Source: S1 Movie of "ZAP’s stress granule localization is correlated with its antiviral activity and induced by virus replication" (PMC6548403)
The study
The authors use Sindbis virus (SINV), an alphavirus, in cultured human U2OS osteosarcoma cells to study where the host protein ZAP sits in the cell during infection, and how this relates to its antiviral role and to stress granules, cytoplasmic bodies that regulate mRNA translation.

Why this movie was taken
To follow ZAP and infection over time in single living cells. Naïve U2OS cells (unlabelled) were mixed 4:1 with U2OS cells overexpressing human ZAP tagged with GFP (green), and infected with SINV whose non-structural protein nsP3 is fused to mCherry (shown red-orange; a sign of viral protein accumulation), MOI 1. Overlap of the two appears yellow. Fluorescence images were taken every 20 min, stated as 0 to 24 h after infection; the file has 64 frames, about 21 h at that interval, so exact times are unsure. Faint central seams suggest four fields tiled 2 by 2, not confirmed. No clock or scale bar.

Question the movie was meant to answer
How do the distribution of ZAP and the nsP3 signal change over time, and how are they related within individual cells?

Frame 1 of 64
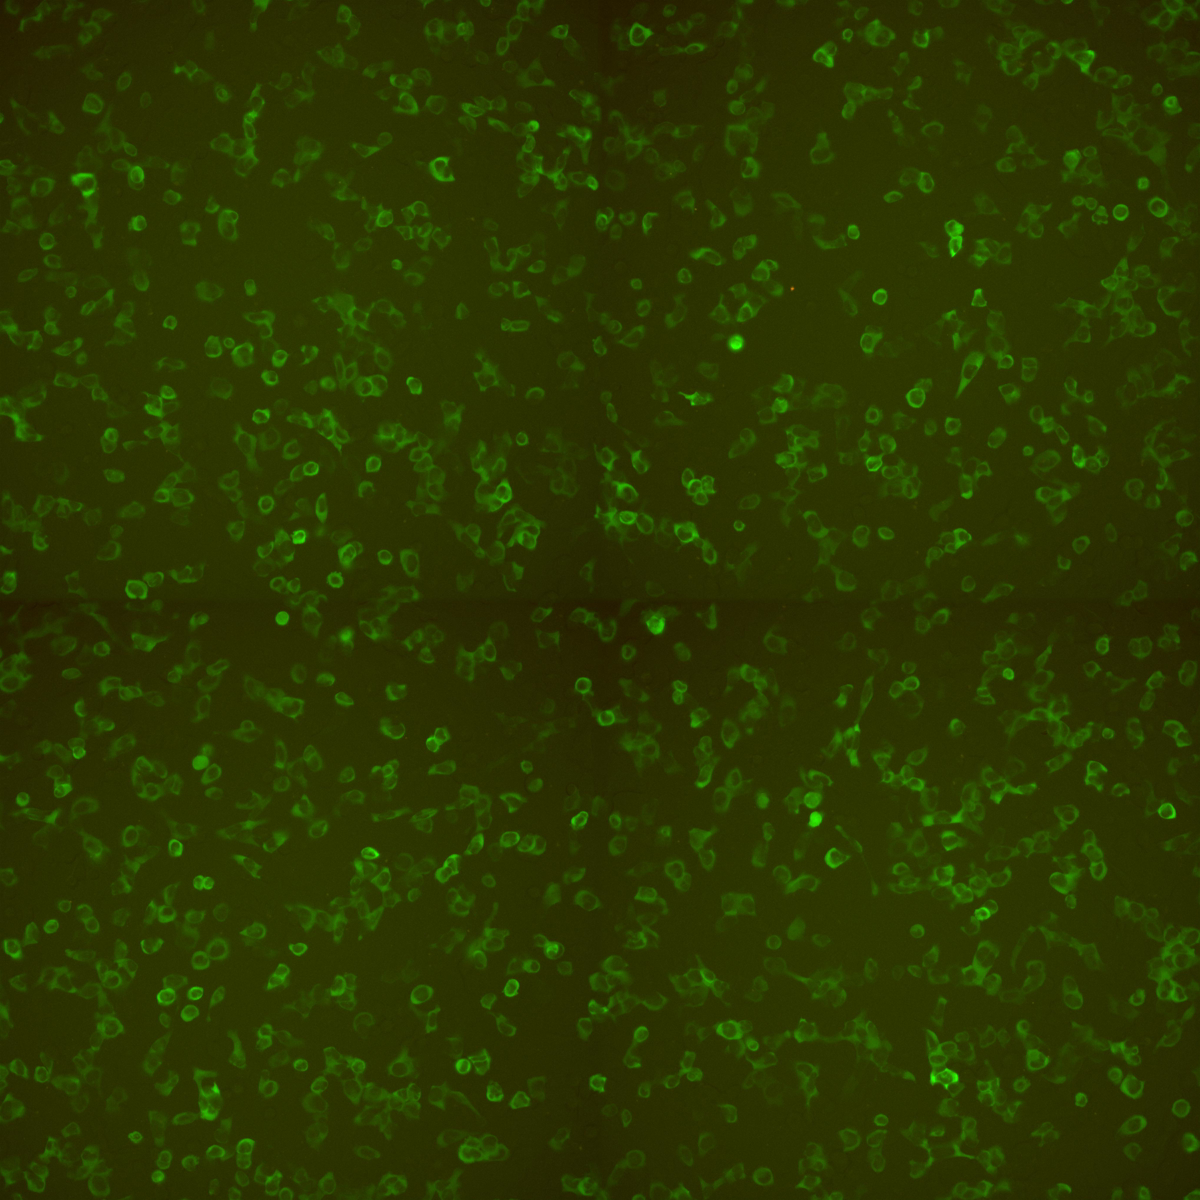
The culture pairs a virus with one of the host proteins that restrains it. Sindbis virus carries a positive-sense RNA genome, which ribosomes translate directly after entry. The resulting non-structural proteins build the replication machinery, so nsP3-mCherry should build up only where viral RNA is being translated and amplified. From other work, ZAP binds CpG-rich viral RNA and, with cofactors such as TRIM25, blocks its translation and promotes its decay (PMC5245905). ZAP can also join stress granules (PMC8853533), where stalled mRNAs gather with proteins such as G3BP, itself a known partner of Sindbis nsP3 (PMC4980055). The experiment asks whether ZAP relocates during infection, and whether cells rich in ZAP hold nsP3 down compared with their naïve neighbours.

At this point the cells look as they would before viral protein has accumulated. Many ZAP-GFP cells are compact and rounded, probably because they were recently plated or handled. ZAP-GFP fills their cytoplasm and is largely kept out of the nucleus, so they appear as rings around a dark centre, without obvious ZAP foci at this magnification. ZAP level varies widely between cells, and a few very bright, round ones may be loosely attached, dividing or dying. The naïve cells cannot be seen, and presumably occupy some of the dark gaps. No cell shows convincing nsP3; one isolated speck is probably debris. Virus may already have entered, but this reporter would not yet reveal it.

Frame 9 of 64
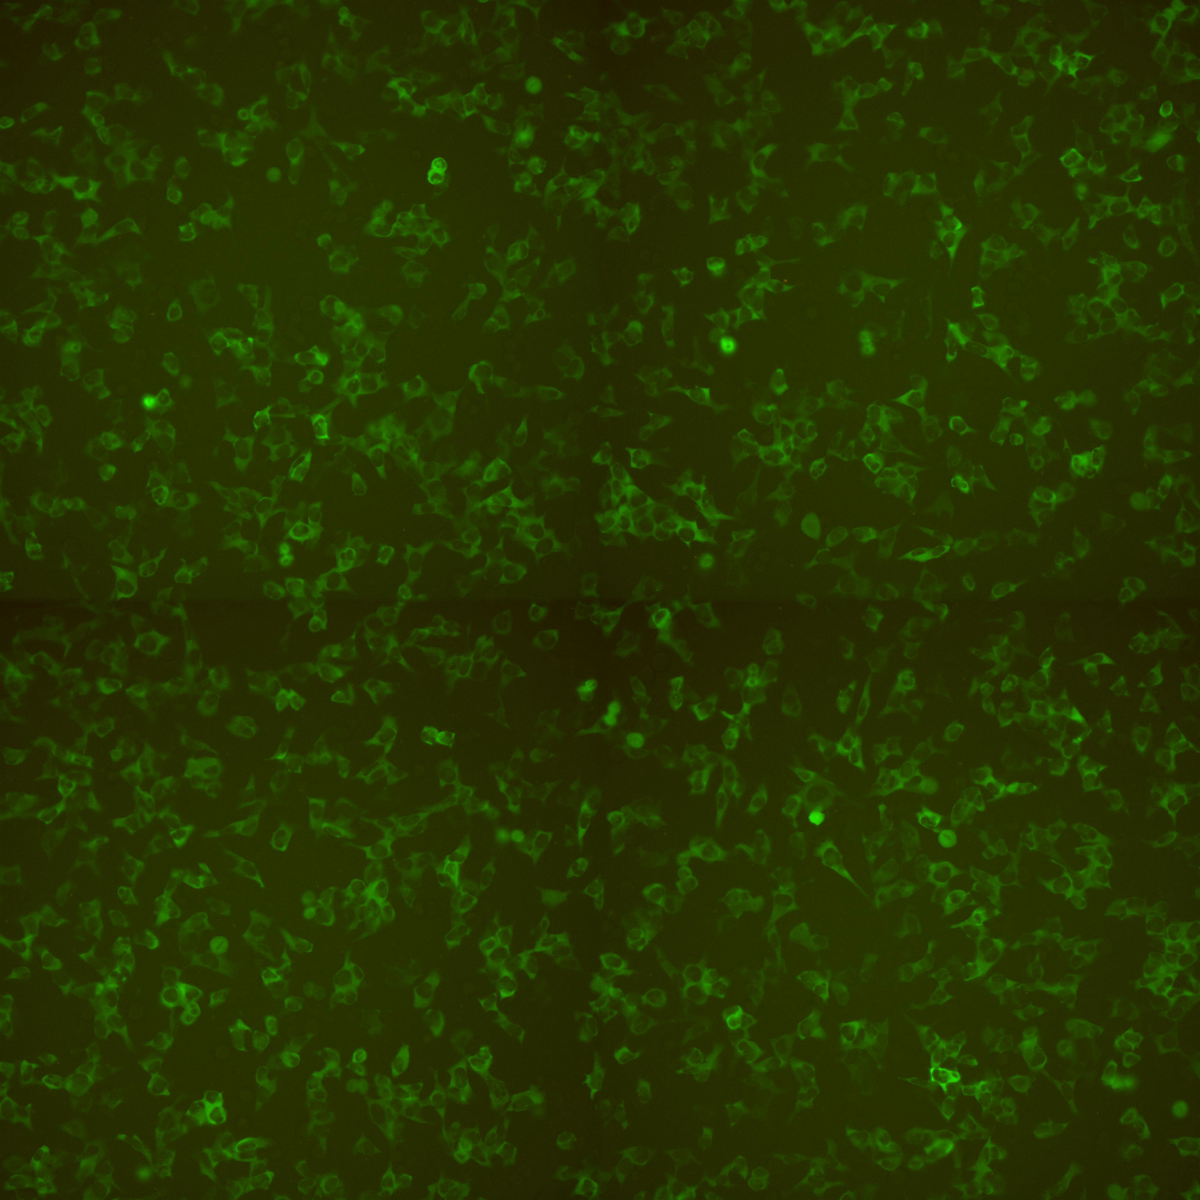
The ZAP-expressing cells are settling and spreading on their substrate, while infection remains hidden. Many that began as compact rings are now flatter and angular, with thin processes and broader contacts with neighbours. Most of this happens within roughly the first hour, then slows, which suggests recovery from plating or the infection procedure rather than a response to virus.

ZAP-GFP stays cytoplasmic, with no obvious foci. It dims slightly while the cells flatten in the first hour, then the ZAP-bright area recovers past its starting value by this frame. This fits cells thinning as they spread, not loss of ZAP. Some of the cells are also dividing: below the centre, one rounds up with ZAP filling its whole body, and 20 min later two touching round cells sit in its place. ZAP fills the body because the nuclear envelope breaks down in mitosis. Other round, blurred cells above the focal plane may be dividing or loosely attached.

No convincing nsP3-mCherry has appeared. Incoming genomes may already be translated, but early nsP3 would be scarce and mCherry needs time to mature, so this silence cannot yet be credited to ZAP.

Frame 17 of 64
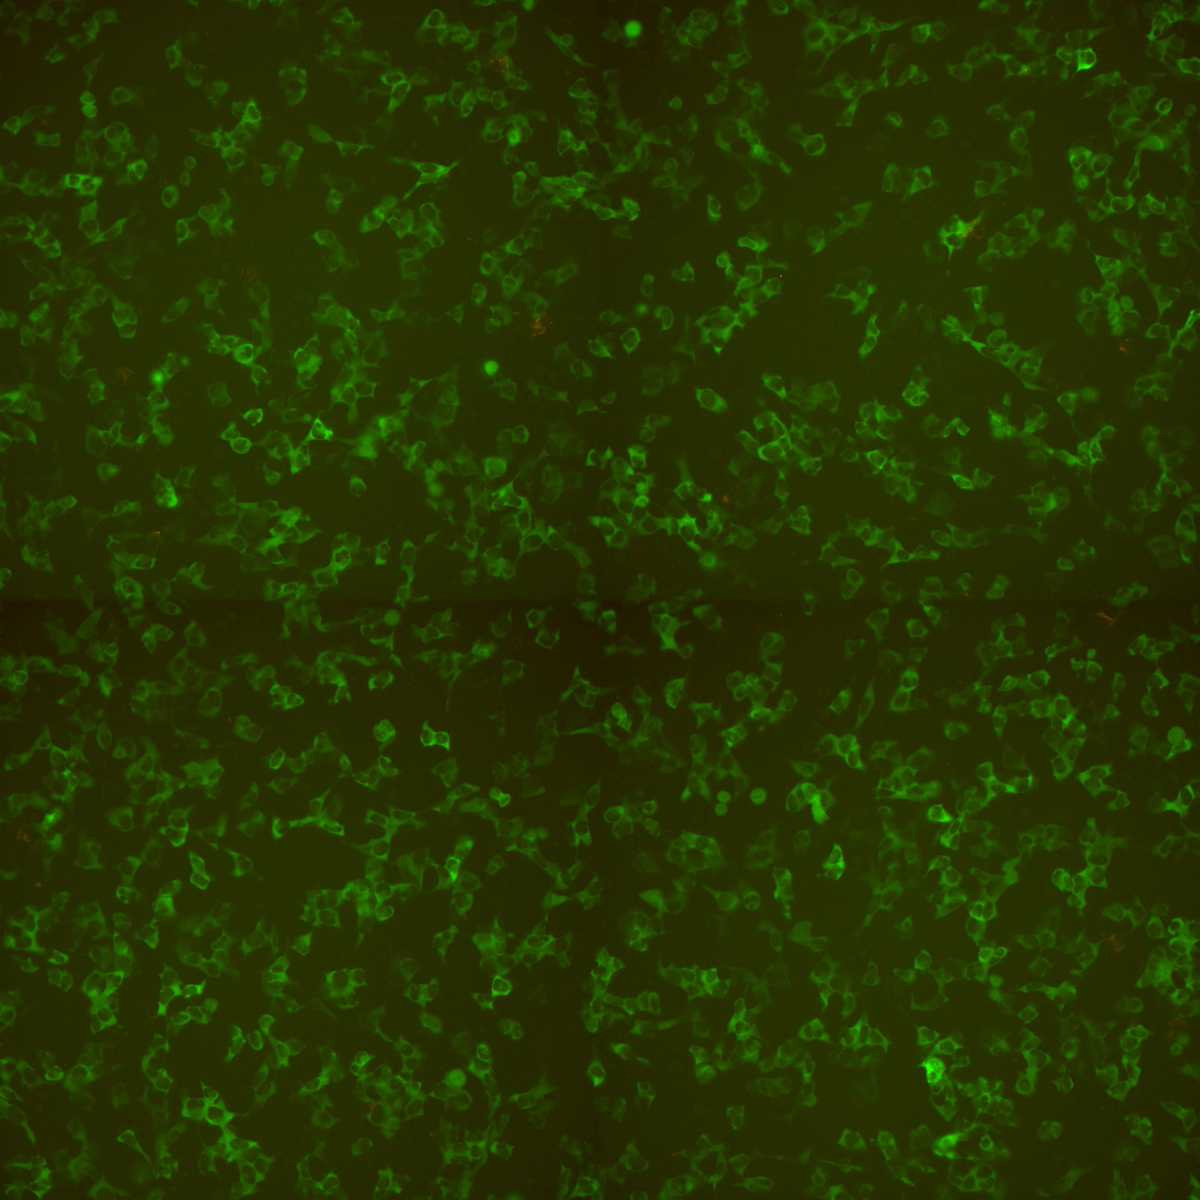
Viral protein has now reached detectable levels in the first cells, roughly five hours into the recording. Faint nsP3-mCherry emerges only toward the end of this interval, from a handful of barely visible patches at about 4 h 40 min to about twenty scattered ones now. Their grainy texture fits nsP3 gathering in cytoplasmic complexes, some probably replication sites, though magnification is too low to identify them. The delay probably reflects RNA amplification plus mCherry maturation, and the scatter suggests separate initial infections rather than local spread.

Most patches lie in gaps between ZAP-GFP cells, presumably in naïve cells; one touches or overlaps a bright ZAP-GFP cell near the upper right. This is what restriction by ZAP would produce, but with naïve cells mixed in at 4:1, chance alone would also favour them.

ZAP-GFP remains diffuse in the cytoplasm, without convincing foci. The ZAP-GFP cells are meanwhile expanding: the area they cover has grown by about a fifth since frame 9, probably through spreading and division. They also keep migrating, and a compact central group loosens, probably through ordinary motility.

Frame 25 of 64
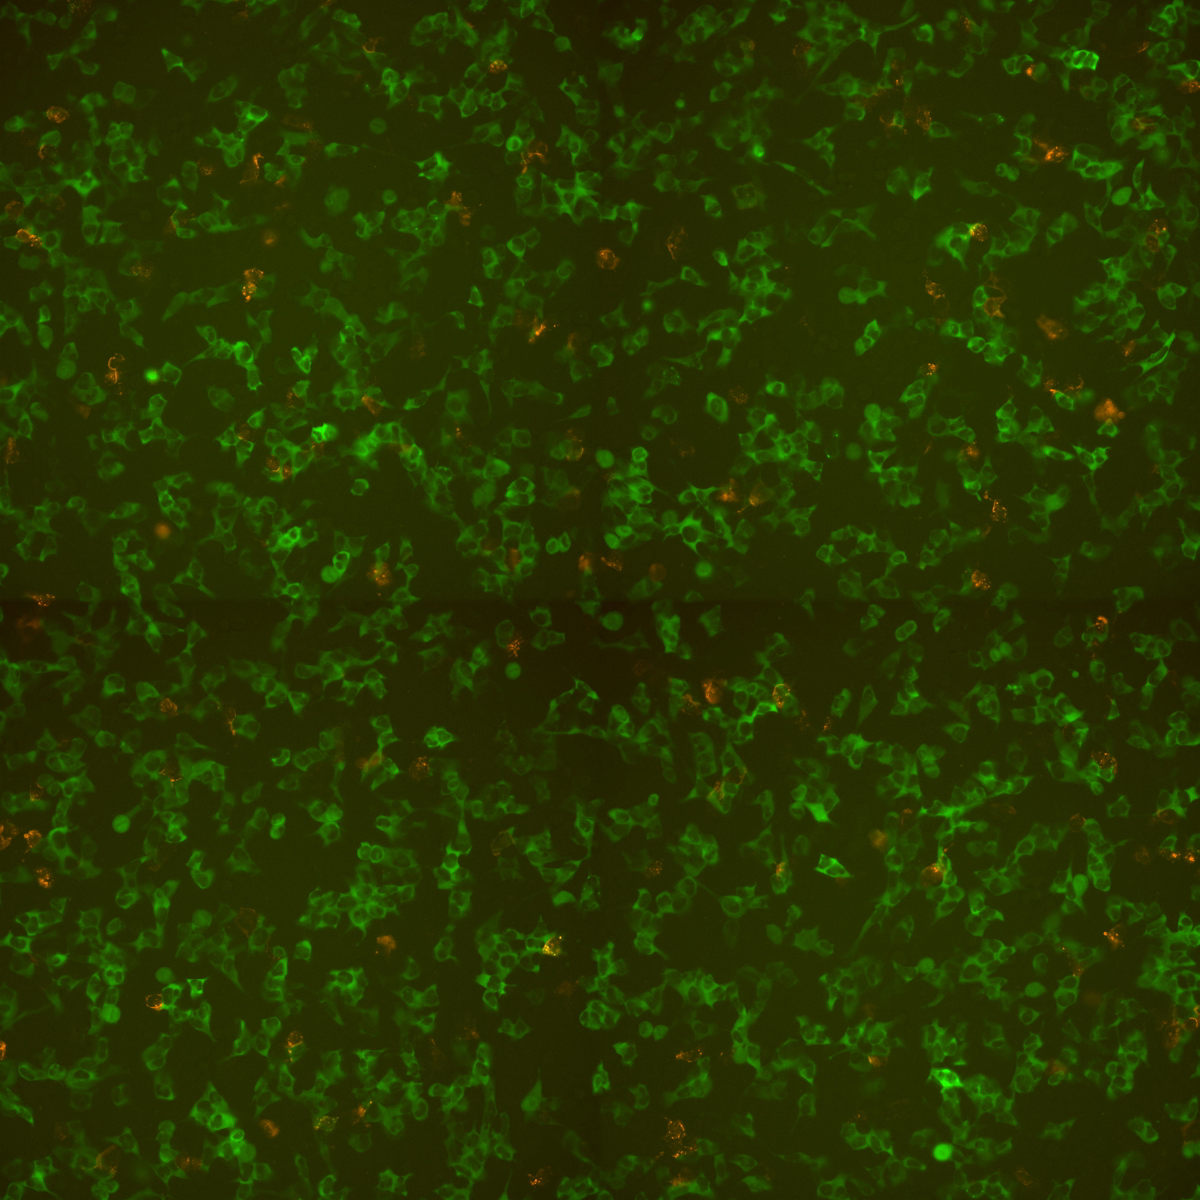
Infection has moved from first detection into rapid accumulation. Over about 2 h 40 min, nsP3-mCherry spreads from about twenty faint patches to well over a hundred, and early patches persist and brighten while new ones appear throughout the field. Replicating viral RNA probably supplies more template for nsP3 translation, and new positives are probably slower first-round infections, though spread from early producers is becoming possible. Positives still look fewer than the roughly 63% expected at MOI 1, so some infections may be undetected or restricted, or the effective dose lower.

In clearer cells, nsP3 forms coarse granules around a dark nucleus. From other work, these could be G3BP-containing complexes or replication membranes (PMC4980055); their identity is unresolved here.

Most nsP3 lies in presumed naïve cells, even beside ZAP-GFP cells. nsP3 covers only about two-thirds as large a share of the ZAP-GFP area as of the rest of the field, although that rest includes empty gaps and naïve cells in unknown number. This is the pattern restriction predicts. A few positives overlap ZAP-GFP. In one, left of centre in the lower half, nsP3 granules build up in or over a cell whose ZAP was already dim, and that ZAP forms no matching bright dots. Low ZAP may have let infection through there, though a naïve cell stacked on it would look similar. Elsewhere ZAP-GFP stays diffuse.

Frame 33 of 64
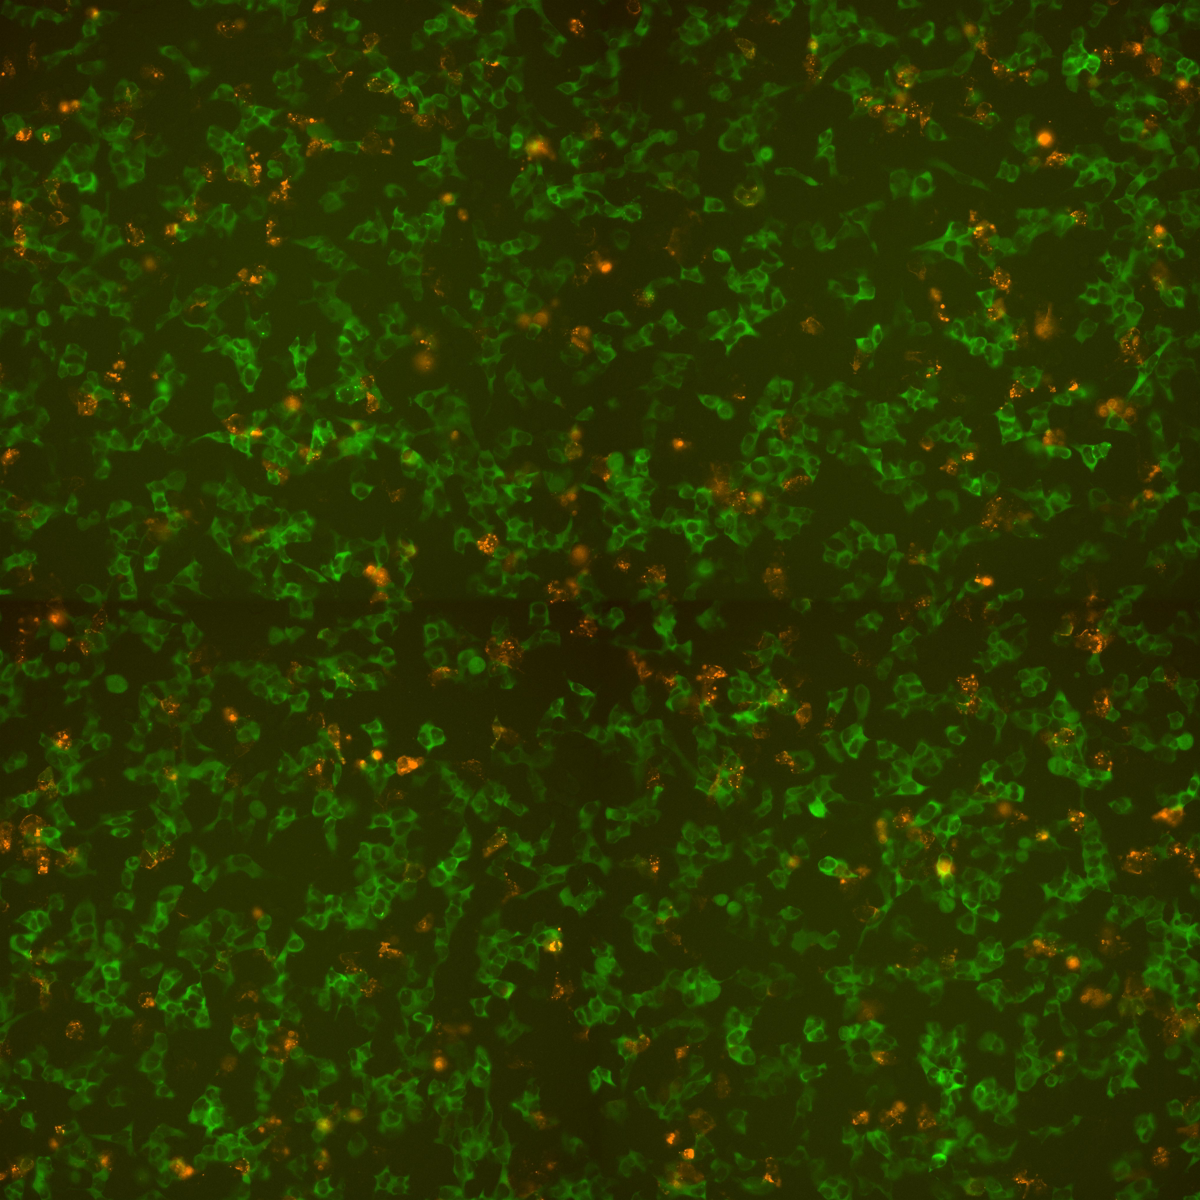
Infection is progressing from viral protein accumulation to visible damage. Over about 2 h 40 min, the area showing nsP3-mCherry grows about fourfold, as earlier positives brighten and many more cells appear. Some now sit in small groups, which could mean second-round spread, since Sindbis can release progeny within several hours, or just patches of naïve cells infected at different speeds.

Several nsP3-positive cells lose their spread, granular form and become compact and bright, some drifting out of focus. In the lower right, one lying against a pair of ZAP-GFP cells draws in to a tight, very bright ball within about an hour, while the ZAP-GFP pair keeps its shape and ZAP. The ball looks double-positive only because it overlaps them. This is probably early cytopathic effect; from other work, nsP2 shuts off host transcription and infected vertebrate cells end in apoptosis (PMC4926186). Rounding also concentrates signal, so not all the brightening is new synthesis.

Most ZAP-GFP cells stay spread, with diffuse ZAP and little nsP3, even beside bright infected neighbours. nsP3 still covers a smaller share of ZAP-GFP area than of the rest of the field, by about a quarter, which fits partial restriction. A first hint of ZAP relocation appears near the centre: one dim ZAP-GFP cell touching an infected cell gains several small cytoplasmic dots, where its ZAP had been smooth. Stress granules are a candidate, unproven without a marker.

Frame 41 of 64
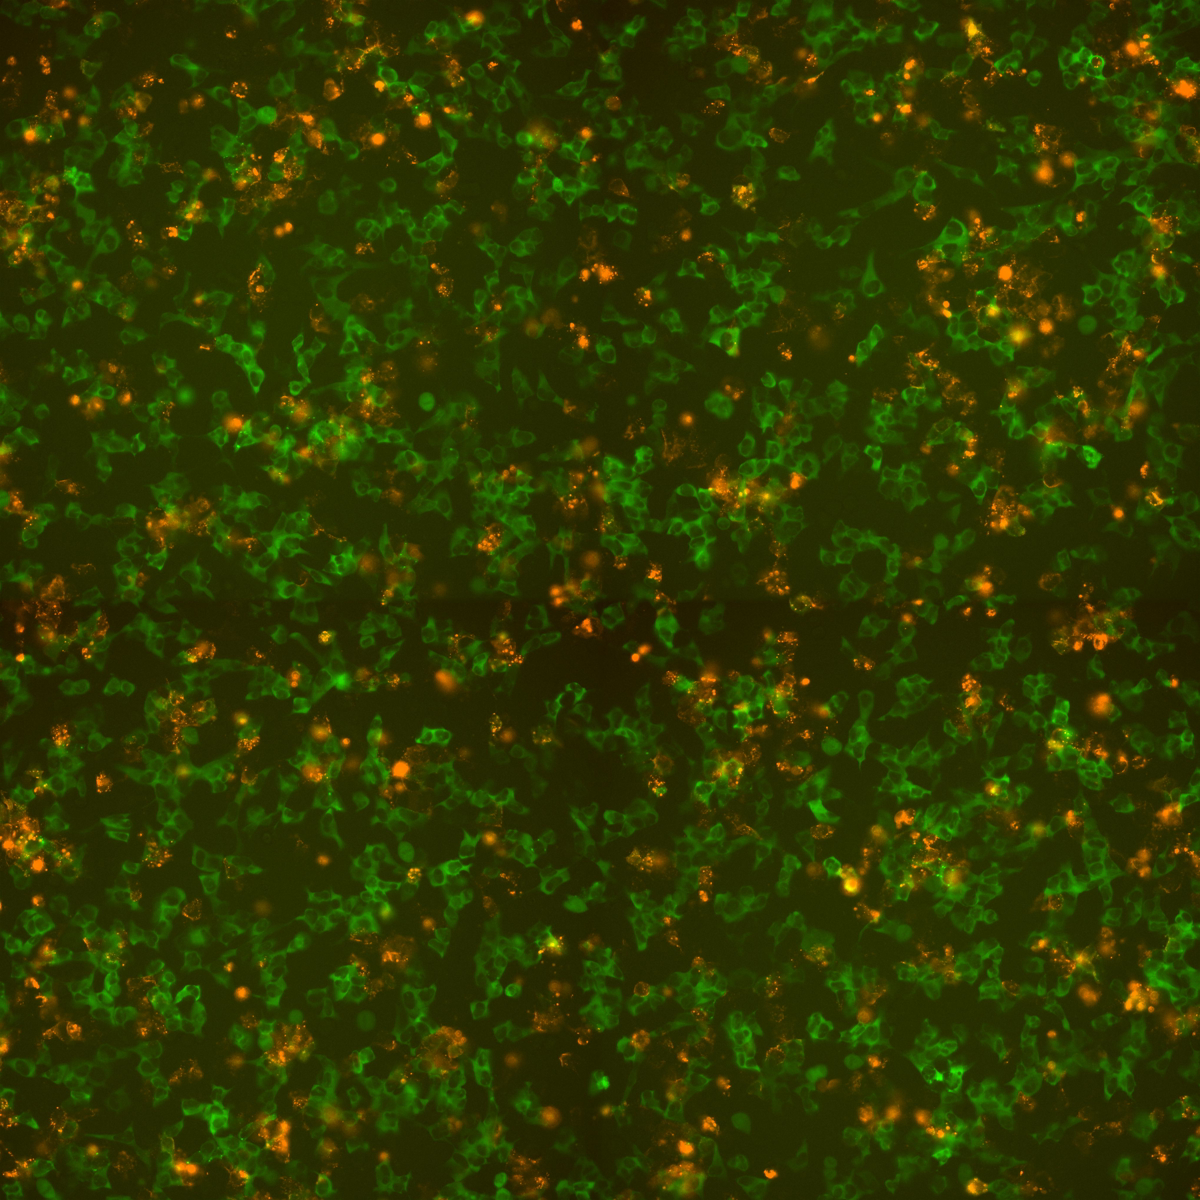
Infection is now expanding from scattered cells into neighbourhoods, and ZAP begins to relocate in some cells within them. Over about 2 h 40 min, the nsP3-mCherry area grows more than twofold, and several isolated positives become clusters, notably in the upper right and lower right. Growth around earlier positives favours second-round spread of progeny virus more than before, although slow first-round infections in crowded naïve cells could look similar. Infected cells are at different stages: some remain spread with perinuclear granules, while more have become compact, bright or out of focus, consistent with advancing cytopathic effect.

From about 12 h 40 min, ZAP-GFP cells in the lower-right focus, smooth until then, develop several sharp ZAP dots in the cytoplasm, and a few appear at the edge of the left-central focus. From other work, ZAP joins stress granules on viral infection (PMC8853533), so these are probably stress granules, though no marker shows it. Infected neighbours are close by, so viral RNA in these cells, or stress from the surroundings, could be the trigger.

Most ZAP-GFP cells still show diffuse ZAP and little nsP3, but the difference is narrowing: nsP3 now covers nearly as large a share of ZAP-GFP area as of the rest of the field. Restriction leaking under rising exposure could explain this, as could infected bodies lying over ZAP-GFP cells. The bright yellow body beside a ZAP-GFP ring is the latter case: an infected neighbour rounds up there and swells out of focus, while ZAP stays in the adjoining cell.

